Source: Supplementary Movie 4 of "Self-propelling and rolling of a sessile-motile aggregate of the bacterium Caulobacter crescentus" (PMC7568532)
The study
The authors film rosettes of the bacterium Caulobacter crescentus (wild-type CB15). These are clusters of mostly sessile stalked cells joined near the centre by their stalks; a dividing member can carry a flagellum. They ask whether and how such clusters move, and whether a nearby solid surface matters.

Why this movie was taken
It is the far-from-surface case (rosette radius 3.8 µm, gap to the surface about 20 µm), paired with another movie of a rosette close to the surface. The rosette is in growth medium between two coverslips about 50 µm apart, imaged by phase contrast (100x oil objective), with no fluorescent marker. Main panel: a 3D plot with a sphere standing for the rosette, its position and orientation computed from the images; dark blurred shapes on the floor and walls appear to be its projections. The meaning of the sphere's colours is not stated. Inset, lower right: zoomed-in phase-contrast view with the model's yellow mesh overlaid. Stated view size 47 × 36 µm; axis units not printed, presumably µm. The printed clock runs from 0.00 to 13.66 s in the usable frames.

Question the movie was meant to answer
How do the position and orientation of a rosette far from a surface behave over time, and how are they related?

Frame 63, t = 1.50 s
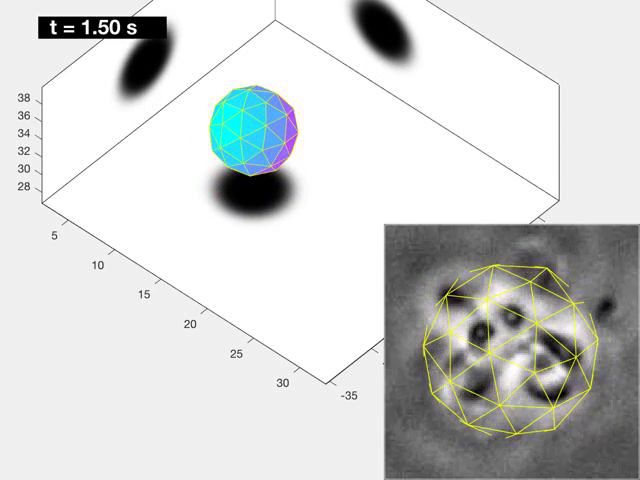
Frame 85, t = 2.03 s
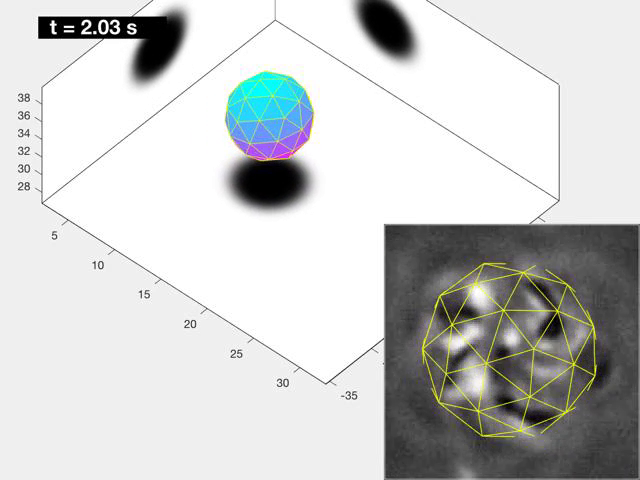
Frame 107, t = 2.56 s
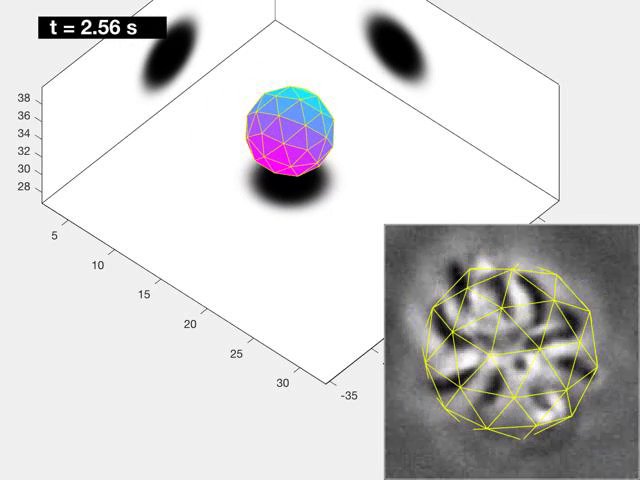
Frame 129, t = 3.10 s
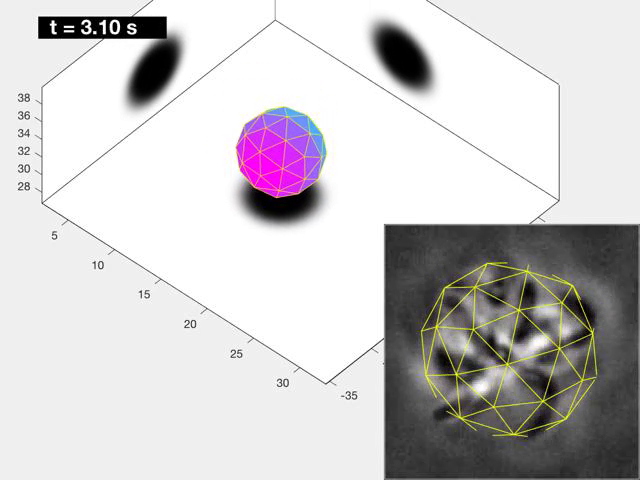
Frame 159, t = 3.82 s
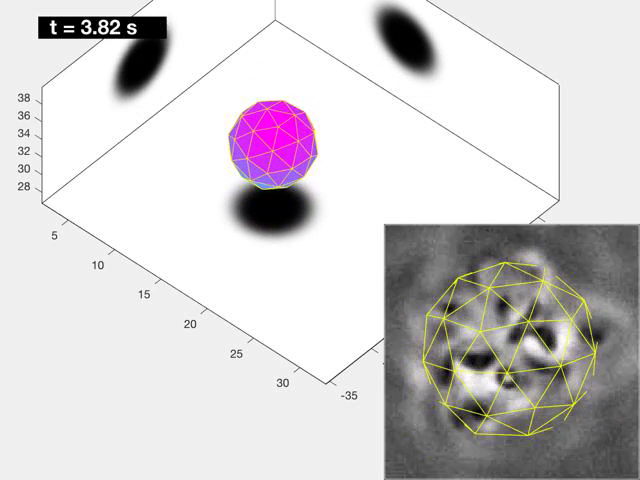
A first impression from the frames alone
The rosette turns too much for its speed to be driven by one off-centre push. Frames and modelled pose: travel averages about 5 um/s while turning averages about 80 degrees/s (about 1.4 rad/s). Established: for a sphere of radius R far from walls, a single force giving speed v and spin w needs a lever arm of at least (4/3)R^2 w/v. My calculation gives about 5 um, more than the 3.8 um radius. In the lulls near 5.1 and 7.85 s it exceeds 20 um. Inference: the torque must come largely from opposed flagella whose pushes cancel, from the counter-torque of spinning motors, or from both. The rosette therefore probably has more than one active motor, which the movie never shows directly.

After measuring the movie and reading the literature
Cluster spins fast for its speed; motors uncounted
In the authors' model of one bacterial cluster swimming far from any surface, the spin is usually too large for its speed to come from a single off-centre push alone, but the spin rate is inferred indirectly and one motor's own twist could add to it, so the movie does not show how many motors are running.

Does this Caulobacter rosette turn too fast for its speed to be pushed by one off-centre flagellum? For a sphere in bulk fluid a single thrust giving speed v and spin w must act at least (4/3)R^2*w/v from the centre (established).

What cannot be tested: flagella are invisible in the movie, there is no reference rosette with one known flagellum, and true depth is not measured. The number of motors is therefore untested.

What is seen: in the authors' displayed model of this one rosette, speed averages 4.7 um/s and spin 87 deg/s at 0.22 s smoothing. The median lever is 5.75 um, above the 3.8 um radius in 76% of window positions. In two lulls, at 5.1 and 7.85 s, it peaks at 30 and 39 um. The first reader's numbers hold.

Whether the real rosette spins this fast is less certain. Almost all the spin is out-of-plane tilt, whose size is the spread of image velocities divided by a computed depth spread. This quantity cannot cancel: displayed tilt never falls below 36 deg/s in 564 steps. The axis of my own flow agrees only weakly with the mesh's tilt axis (0.84; chance 0.71; simulated rigid rosettes usually 0.97-0.99). If real tilt were 60% of that displayed, the median lever would fall to 3.6 um.

A control went against calling it an artefact. Simulated rosettes with no tilt gave a velocity spread of 0.36-0.38 px; the real one is 2.27 px, in line with real tilt of the displayed size. The simulation lacks the mesh overlay and compression, so it does not settle the point. A bound using only in-plane spin and speed exceeds the radius in 13% of the time, or 27% if image flow is believed over the mesh. Some excess probably survives.

Excess over a single thrust does not mean several motors. One motor also exerts a counter-torque, constant at high load in Caulobacter (PMC4302598), and cells project beyond the nominal radius. The mean load is about 0.34 pN and 2.1 pN um (sphere estimate). In favour of several motors, thrust is not fixed in the body frame (4% explained) and speed varies independently of spin (r = 0.06). Reversals, a swinging hook or pose error would look alike.

Movie 3 also shows a large ratio (about 7 um), but near a wall the formula fails. The paper argues for one motor and discusses opposed flagella. I found no lever-arm calculation there.

Verdict: ratio confirmed in the model for one rosette; its cause cannot be told from this movie.

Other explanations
1. Tilt inflated enough to remove the whole excess: about 25%. For: rectified formula, weak axis agreement, uniform image flow hardly follows tilt (r 0.09-0.31). Against: the simulated no-tilt floor is six times too small, and the in-plane-only bound still exceeds R in 13-27%. The simulation has no mesh overlay and no compression, so the true floor is higher than it shows.
2. Two or more active flagella with partly opposed thrusts: about 20%. For: constant body-fixed thrust explains 4% of v^2 and adding a drift 7%; two lulls with continued spin. Against: accumulated orientation error and z error (below 3 um) can spoil a body-frame fit; reversals or a swinging hook change thrust with one motor; authors estimate 3% odds of more than one active flagellum.
3. Position error: rms v_z 3.9 exceeds v_x 1.7 and v_y 2.9 um/s. If v_z is exaggerated, the true lever is larger, which favours the first reader. Size unknown.
4. Splices, jumps, repeats: excluded.
The remaining few per cent: other causes, such as background flow or a strongly non-spherical shape.

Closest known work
PMC7568532 (opened; source paper): same rosettes, torque-drag scaling, opposed flagella discussed. It differs in not comparing torque with speed as a lever arm, and in concluding one motor. PMC4302598 (opened at the torque and thrust passages): constant motor torque of single swarmers at high load; no rosettes. PMC7534056 and PMC5677366 (not opened): motor structure and control. What is left as new is only the lever-arm comparison on this one rosette. One literature search, so absence in print is weakly tested.

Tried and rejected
My first draft called the excess an artefact. The simulation in a check did not support a noise floor large enough, so that is withdrawn as the leading verdict. Treating the minor flow axis as pure noise (tilt factor 0.67, median lever 3.8-4.1 um, 50-56% above R) is not valid as a measurement, because rigid simulations also show a large minor axis. A true icosphere gave false 32-36 degree jumps. A check kinematics superseded by a check. Constant drift plus body-fixed thrust: 7% of v^2. Movie 3 after frame 489 dropped, tracking broke at 495. In-plane flow 1.5 times the mesh spin is unexplained; leftover mesh overlay may contribute to my flow.

